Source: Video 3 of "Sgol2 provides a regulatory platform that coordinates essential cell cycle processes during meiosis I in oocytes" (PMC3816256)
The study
The authors take oocytes from mice lacking Sgol2 (shugoshin-like protein 2), inject mRNA for normal or mutated Sgol2, and follow the first meiotic division in culture to test what Sgol2 does there.

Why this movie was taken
It is the add-back condition in a set that also includes control oocytes, uninjected-with-Sgol2 knockout oocytes and knockouts given mutant Sgol2. One Sgol2-knockout oocyte was injected at the germinal vesicle (GV) stage with mRNAs for wild-type Sgol2, GFP-MCAK (green; MCAK is a microtubule-depolymerizing kinesin) and H2B-mCherry (red; chromosomes). Single panel with the two colours merged; each frame is a projection of confocal sections. The methods give, for live imaging in general, 8 to 16 sections 1.5 or 2.0 µm apart, every 5 to 10 min for 12 to 14 h; the exact interval here is not stated. No clock or scale bar is visible in the two frames checked. The file has 302 frames but only about 71 distinct images.

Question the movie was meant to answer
In a knockout oocyte supplied with Sgol2, where is MCAK found over time, and how do the chromosomes move and change in arrangement and shape?

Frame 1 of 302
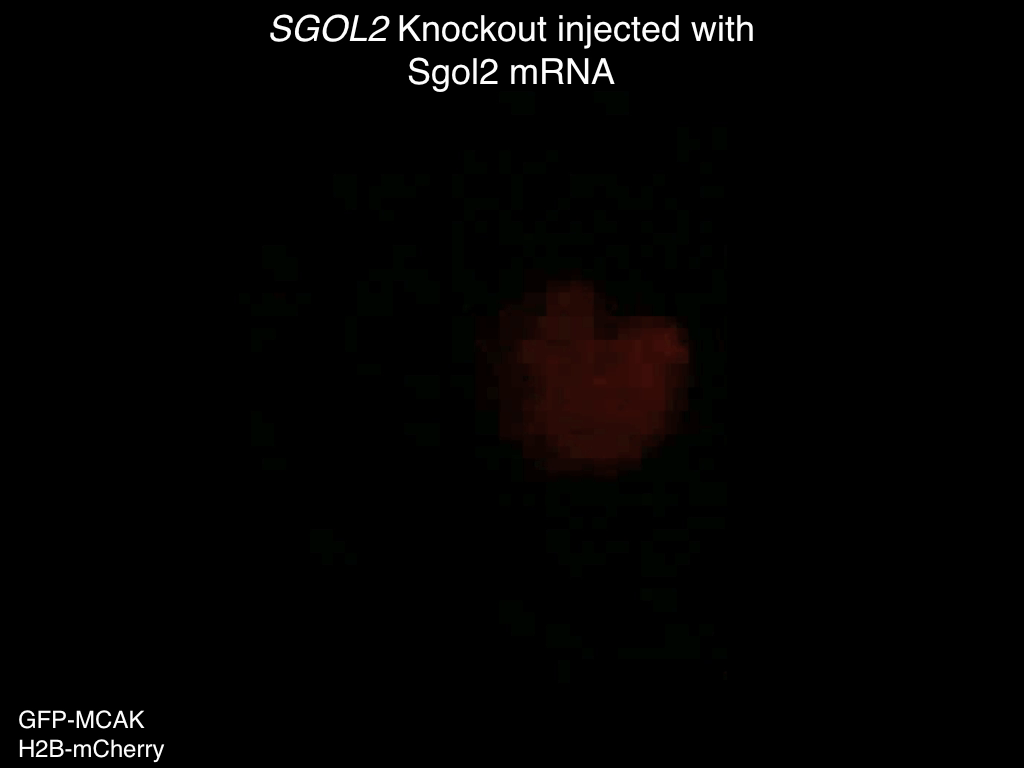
The oocyte is at or near the start of meiosis I, with its chromatin still gathered in one compartment. H2B-mCherry fills a single broad, dim, off-centre mass in which no separate chromosomes stand out. Its spread suggests an intact germinal vesicle, or one that has only just broken down; frame blur and compression prevent a firmer call, and the notch in its outline may not be real. GFP-MCAK is barely above background, perhaps because little has yet been translated from the injected mRNA, so its location cannot be read.

After nuclear breakdown, a mouse oocyte normally condenses 20 bivalents, builds a spindle without centrioles, and spends hours correcting attachments until the two kinetochore pairs of each bivalent pull toward opposite poles. Separase then cleaves cohesin along the arms, while cohesin near centromeres is protected to hold sister chromatids together until meiosis II. Shugoshins recruit the phosphatase PP2A for that protection. In mitotic human cells, Sgo2 also brings MCAK to centromeres, where its microtubule-depolymerizing activity can help correct attachments.

This oocyte lacks its own Sgol2 but has been given wild-type mRNA. The test is whether restored Sgol2 places MCAK on the chromosomes, and how the bivalents then move, stretch and align.

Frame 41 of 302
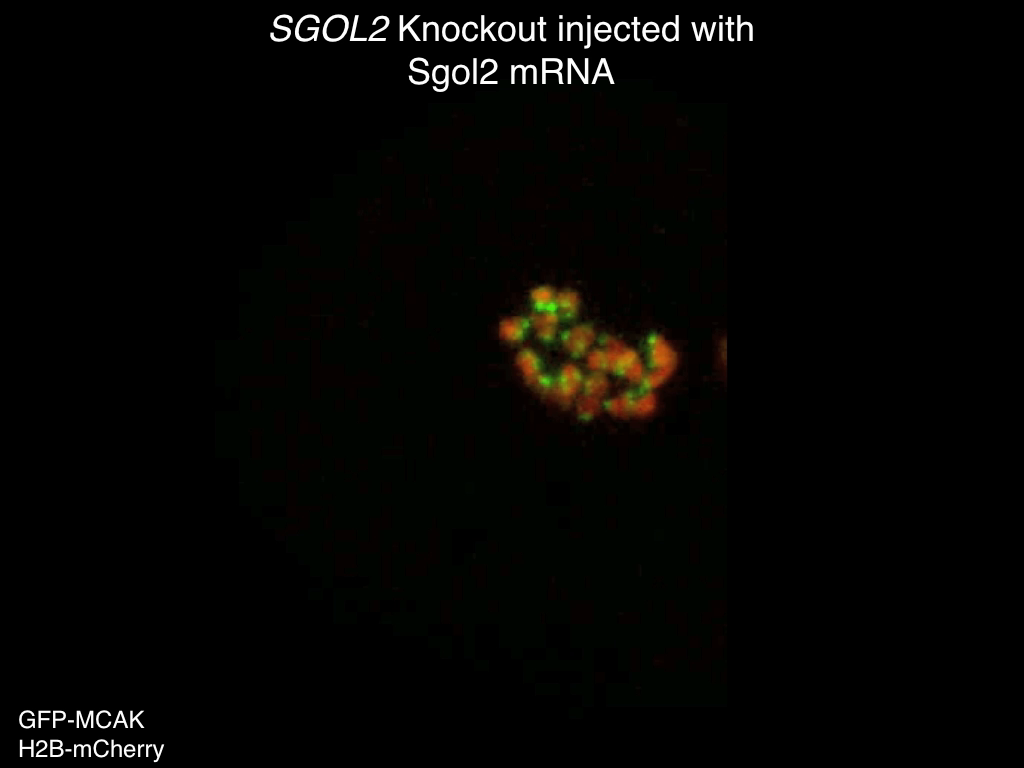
The oocyte has entered prometaphase I, and MCAK has gathered at discrete sites on its chromosomes. H2B-mCherry first stayed in a rounded compartment, supporting an intact germinal vesicle in frame 1, then contracted abruptly into a smaller, brighter, irregular clump, as expected when the envelope breaks down and Cdk1 drives condensation. The clump has since loosened into separate compact bodies, probably bivalents, although overlap prevents a count. They form a curved, open band with no clear metaphase plate; a few that lay apart from the rest now sit closer to the group. A young spindle is probably moving them, but microtubules are unlabelled.

GFP-MCAK appeared as a faint haze over the chromatin, then sharpened into bright foci on and beside the chromosomes, with little in the cytoplasm. Their punctate pattern suggests centromeres, consistent with recruitment by restored Sgol2. Accumulating GFP-MCAK must also contribute to the brightening, and only the knockout without Sgol2 can show whether the foci depend on it.

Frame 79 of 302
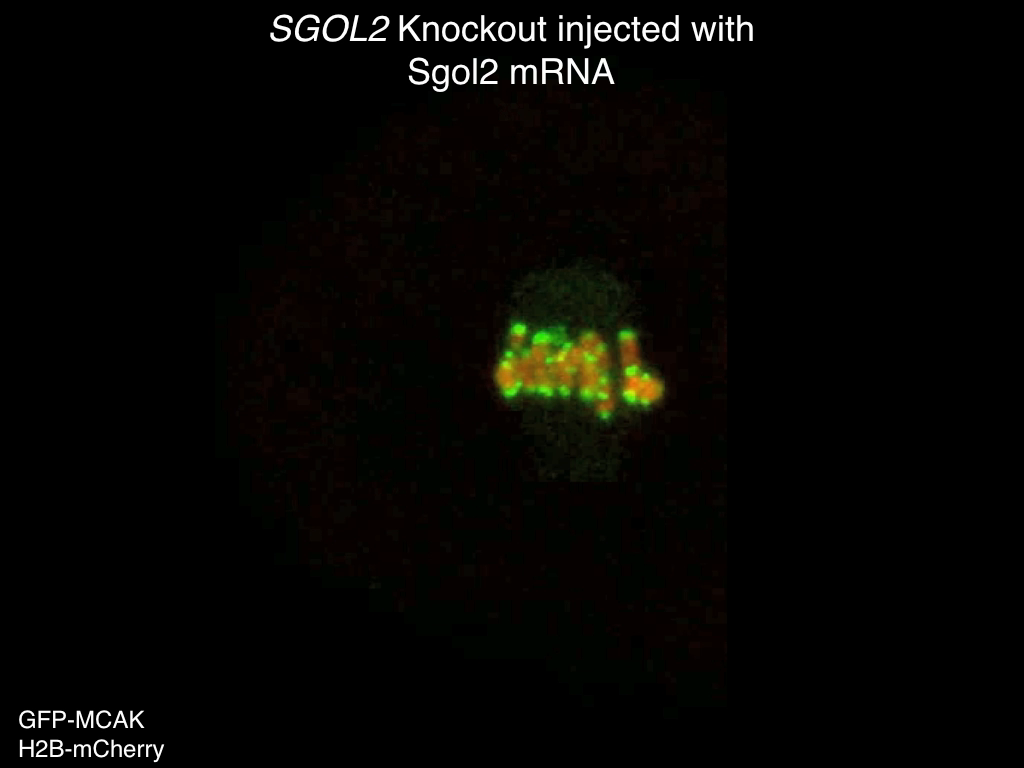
The bivalents have bioriented and congressed into a metaphase I plate, with MCAK concentrated at their pole-facing ends. The open band first rearranged with little net alignment. Individual bivalents then lengthened along a common axis, as expected when homologous kinetochores are pulled toward opposite poles while arm cohesion and chiasmata resist. One body moved out toward a pole before the plate formed, then was no longer isolated there; it probably reoriented and congressed. A few bivalents at the plate's edge still stand slightly apart.

GFP-MCAK foci brightened and now line both faces of the plate, strengthening their assignment to centromeres, where restored Sgol2 may be holding MCAK. A fainter GFP-MCAK haze has also grown into a barrel on both sides of the plate, revealing the spindle region. This could be MCAK bound to microtubules or soluble protein enriched there. Whether centromeric MCAK helped correct attachments or limits bivalent stretching requires comparison with the knockout.

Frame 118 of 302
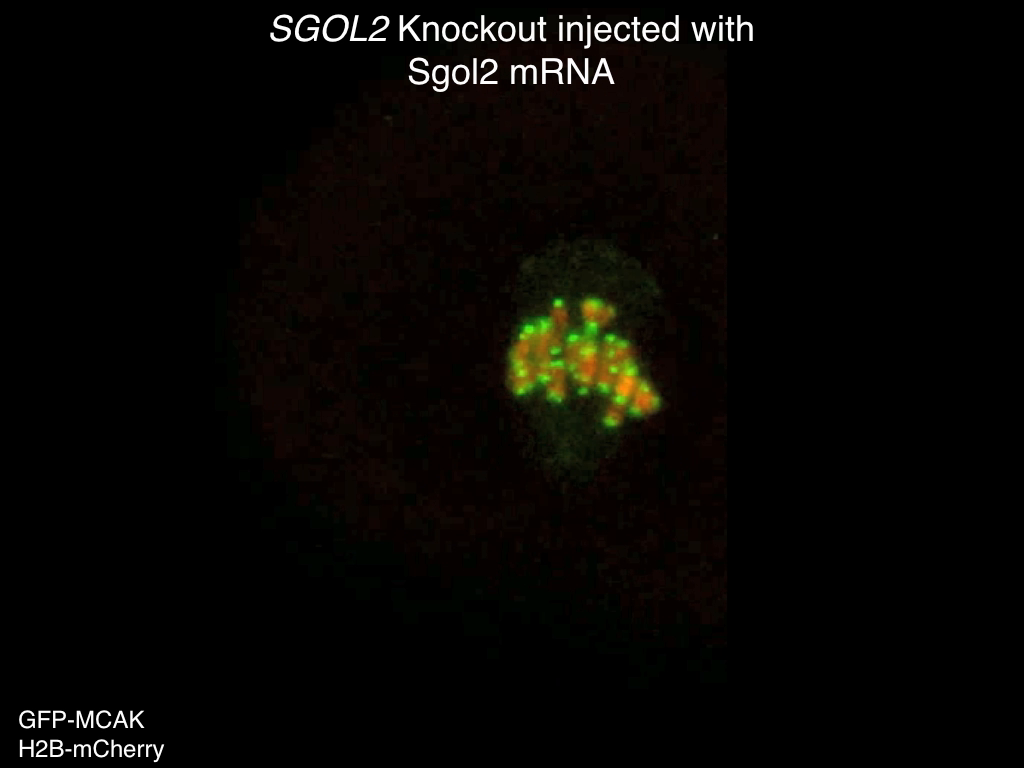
The oocyte is still in metaphase-like meiosis I, but its alignment is unstable. The plate first stayed compact, with stretched bivalents spanning it, then one bivalent bulged out and moved toward a spindle pole, where it remains. Its rounded shape, unlike its elongated neighbours, suggests that it lost opposing tension, perhaps because both homologues are attached toward that pole. Another compact body later appeared on the opposite side near the plate's edge, and the plate is now bent and looser. The GFP-MCAK haze is no longer a flat-ended barrel: it domes over the stray bivalent's pole and tapers toward the other, so tilting or reshaping of the spindle may explain part of the curvature. The tapered pole also lies closer to the oocyte surface than before, which may be the start of spindle migration. My earlier statement that the bivalents had bioriented was too broad: some attachments were evidently incomplete or reversible.

MCAK foci persist at bivalent ends and on the displaced bodies, so centromeric MCAK does not by itself guarantee stable alignment; it may be helping to release wrong attachments. The chromosomes have not split into two groups, so anaphase has not begun.

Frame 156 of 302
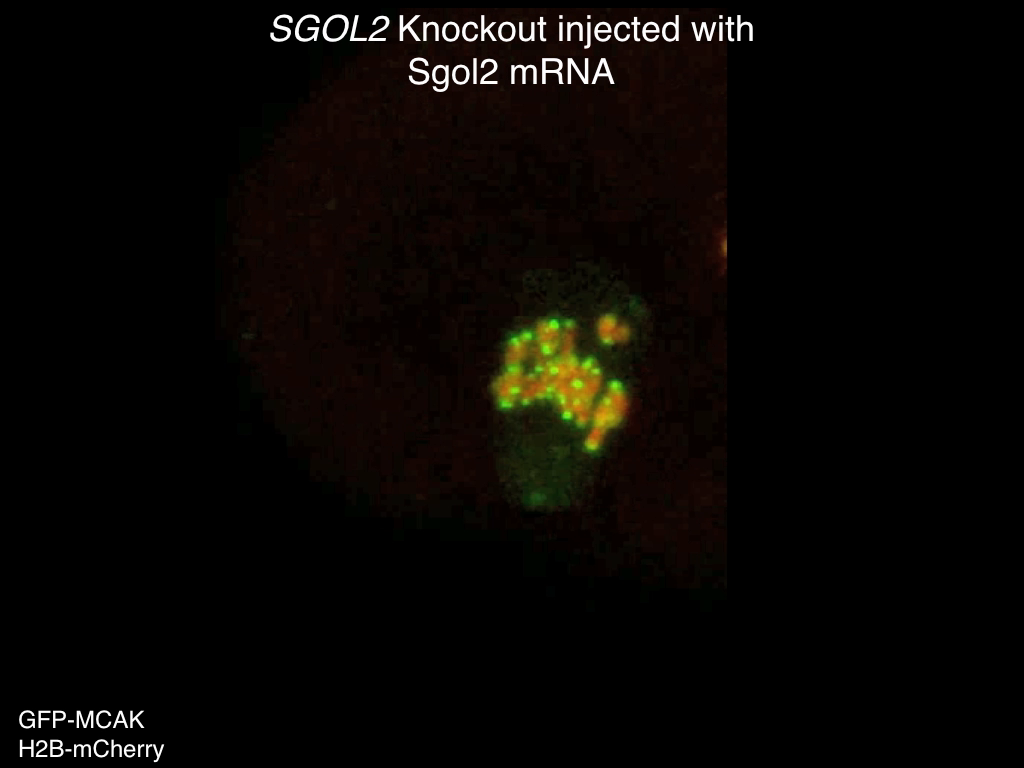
The oocyte is moving its metaphase I spindle toward the cortex, which will make the coming division unequal, while most bivalents are under tension and one remains uncorrected. The spindle travels along its own axis, with the pole opposite the stray bivalent leading: the plate's distance from the oocyte surface falls from about 0.9 to 0.6 of the oocyte's radius, and the leading edge of the GFP-MCAK haze nearly touches the cortex. Rolling of the oocyte could contribute, but actin filaments are known to drive such migration in mouse oocytes [PMC6959240].

The plate opened into a loose, bent array of stretched bivalents, then regathered without becoming flat. The compact body at its edge gave way to more elongated chromosomes, perhaps because it regained opposing pull, although rotation could also change its outline. The displaced bivalent stayed rounded near the trailing pole and now stands clear of the others, so the MCAK present has not brought about its alignment. Its MCAK foci look weaker than those at the plate, but depth could explain this.

A GFP-MCAK patch has gradually brightened at the leading pole, and that half of the haze looks larger. This favours some MCAK binding at a spindle pole, as in mitotic cells. The chromosomes have not separated into two sets; the spindle checkpoint may be contributing to the delay.

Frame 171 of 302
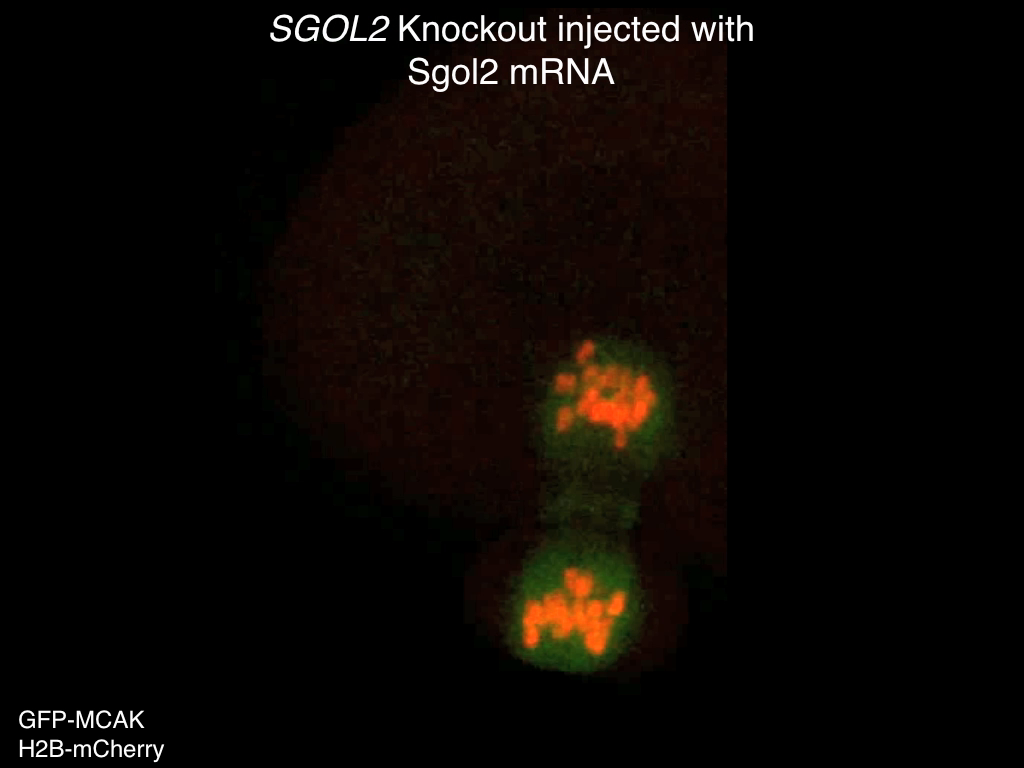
The oocyte has passed through anaphase I and is extruding its first polar body. First, the spindle finished its approach, with its leading pole against the cortex, and the stray bivalent moved back to the edge of the array with MCAK foci visible, so my view that MCAK had failed to help it was premature; spindle tilt may account for part of its return. Then, between two successive distinct images, the chromosomes split into two well-separated sets, one in the oocyte and one in the polar body budding where the spindle had met the cortex. APC/C has presumably activated separase, which cleaved arm cohesin. No chromosome is left between the sets, though a few stand apart on the oocyte side. The compact bodies could be paired-chromatid dyads, but I cannot verify sister cohesion or count them.

GFP-MCAK foci have disappeared from the chromosomes, leaving haze around both sets and faintly between them. MCAK has probably been released from centromeres, perhaps as Sgol2 or Aurora B/C is lost or relocates, rather than simply degraded; in mouse spermatocytes Sgol2 and MCAK both leave centromeres around telophase I [PMC2652116]. The images do not resolve whether release preceded chromosome separation, but in this study's control oocyte foci are still visible when the sets first part, so release probably follows.

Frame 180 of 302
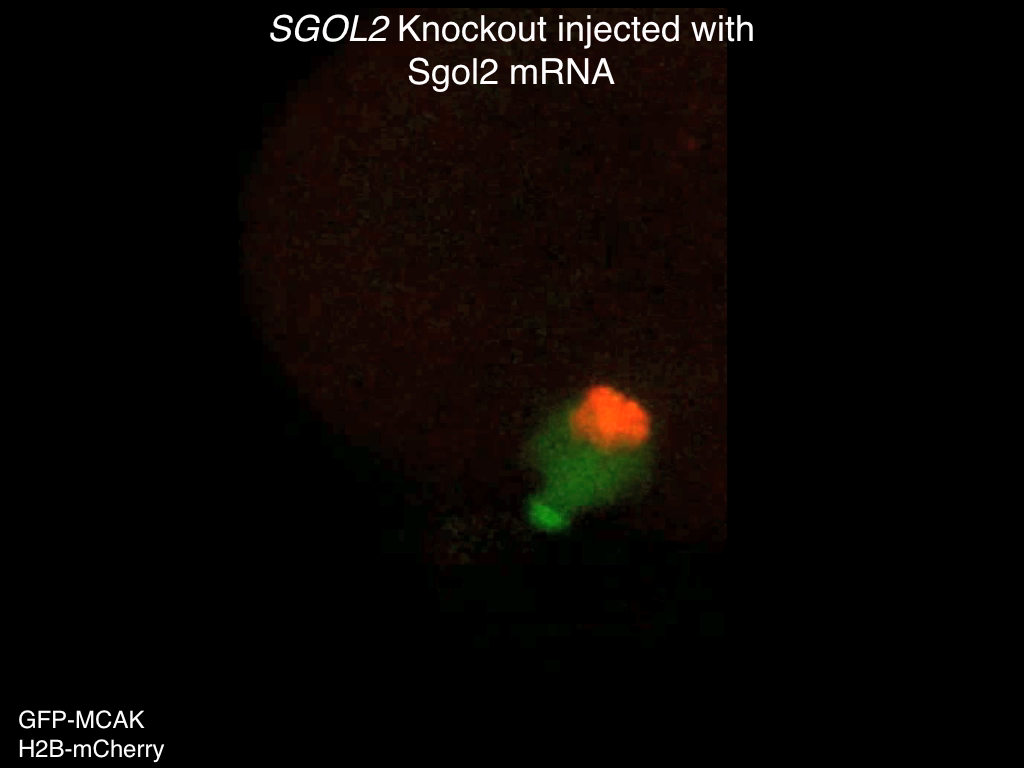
The oocyte is completing telophase I, with its remaining chromosomes clustering while the bridge to the polar body narrows. A bright GFP-MCAK band appears first across the neck between the two cells, then becomes a smaller, compact body at the oocyte's edge. This fits a central spindle being squeezed into a midbody by the cytokinetic ring, though neither microtubules nor actomyosin is labelled. MCAK reaches midbodies in some mitotic cells; here it may bind bundled microtubules or follow Aurora B/C, which supports its redistribution rather than wholesale degradation.

The oocyte's chromosomes draw together into one nearly smooth mass, still without MCAK foci, probably as spindle pulling relaxes before meiosis II spindle assembly. The GFP-MCAK haze lies mainly between them and the midbody, probably marking the remaining half-spindle.

The polar body's chromosomes vanish first, then its GFP-MCAK haze; the polar body most likely moved out of the imaged depth, so its chromosomes can no longer be followed and final abscission cannot be judged.

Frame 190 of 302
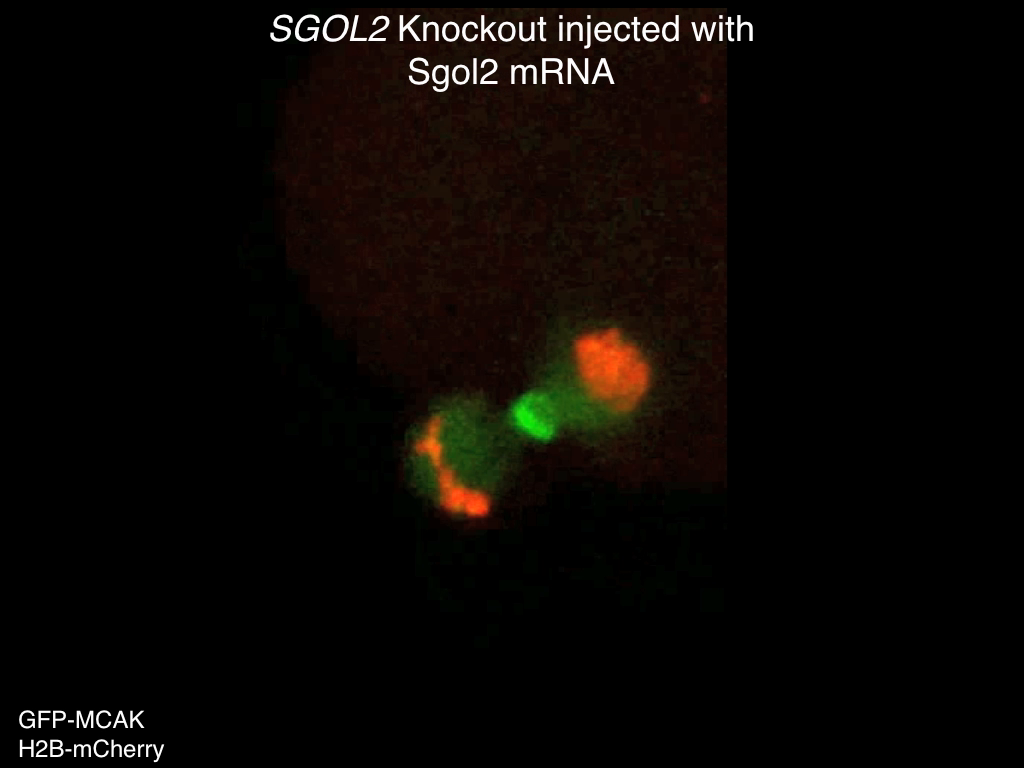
The oocyte and first polar body have reached late telophase I, with a persistent MCAK-rich midbody between them. The polar body's chromosomes are visible again, first as a small piece at its far side and then as a curved band. This supports the view that they had left the imaged depth; the apparent growth is probably further return into focus, though some spreading within the polar body is possible.

GFP-MCAK at the neck has brightened into a compact, cup-like body, with its strongest rim facing the polar body. Microtubule compaction could concentrate MCAK there, and the cup could be a midbody ring or disc seen obliquely, but better focus may add to the brightening. Weaker haze remains on both sides, more on the oocyte side.

The oocyte's chromosomes remain one rounded mass, with a slightly lumpier outline. Neither set shows MCAK foci, and no chromatin is visible in the bridge, so segregation left no obvious trapped chromosome. Abscission still cannot be judged without a membrane marker.

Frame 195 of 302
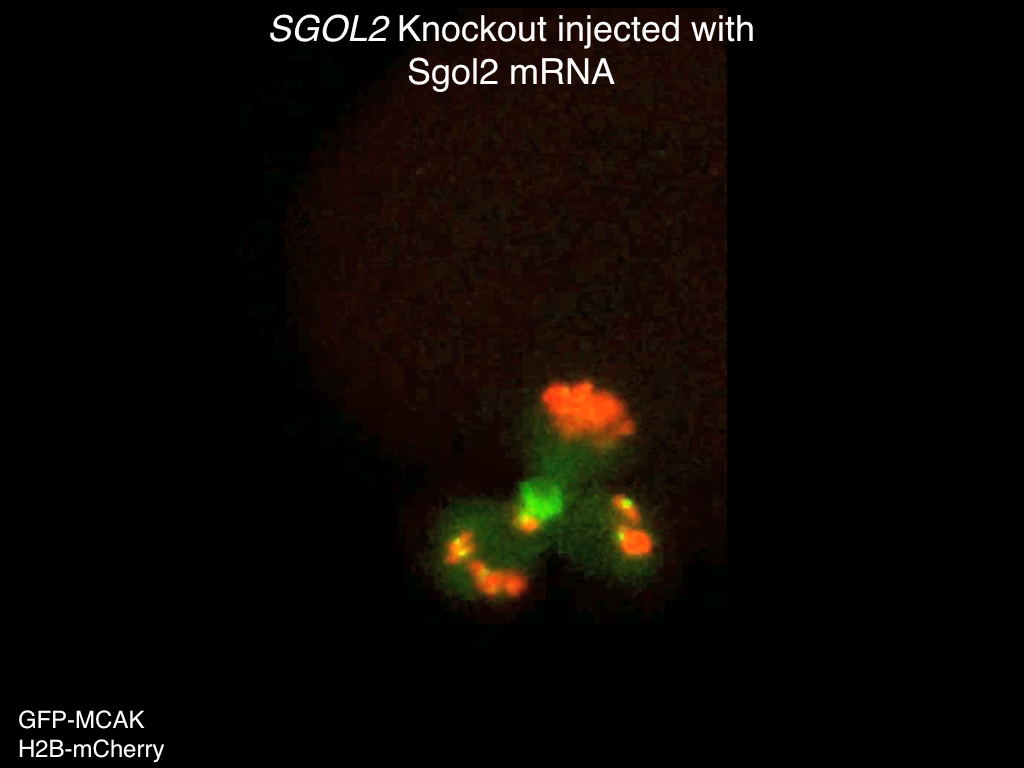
The polar body's chromosomes have scattered into separate groups and carry MCAK foci again, while the oocyte's set remains one cluster. The polar body now has two lobes of MCAK haze. One holds the broken-up curved band and the other a separate chromatin pair. This appeared in a single step between distinct images, so the polar body may be deforming or starting to divide, as first polar bodies often do in mouse. The neck and both chromosome sets also shifted, however, so rotation may simply have exposed a lobe that was hidden or out of depth.

MCAK foci on the polar body's chromosomes suggest that centromeres are recruiting it again, probably as Cdk1 and Aurora B/C activity rises toward meiosis II. The oocyte's mass has become flatter and lumpier, but shows no clear foci yet.

The midbody signal is rounder and less cup-like. A small MCAK-bearing chromatin body lies beside it, so my statement that no chromosome was left near the bridge is now uncertain: it may be trapped there or only overlap in projection.

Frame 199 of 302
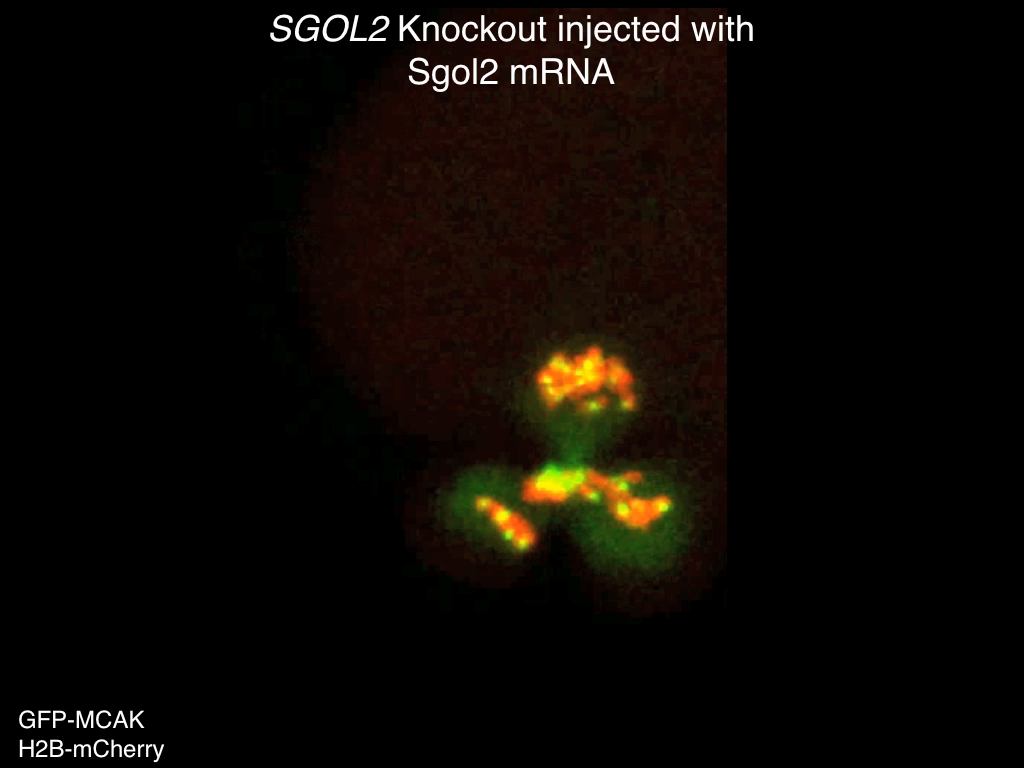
The oocyte is now recruiting MCAK back to its own chromosomes, probably as it enters prometaphase II. Its smooth cluster has loosened into a knobbly, open array studded with GFP-MCAK foci, including on a few bodies at its edge. Because the polar body showed foci first, the two sets seem to reload MCAK slightly out of step, though better focus may sharpen them here. Rising Cdk1 and Aurora B/C activity could restore centromeric binding sites, with Sgol2 as one candidate recruiter. The foci could mark sister centromeres, but the pairs are not resolved.

The polar body keeps its two lobes, now rounder, which favours real deformation or division over rotation alone. Its chromosomes have rearranged abruptly into a rod in one lobe and an irregular chain reaching from the neck into the other, both bearing foci. More chromatin overlaps the flattened midbody signal, so the small body I suspected was trapped more likely belongs to this polar body set. A tapered MCAK haze still links the oocyte's chromosomes to the neck.

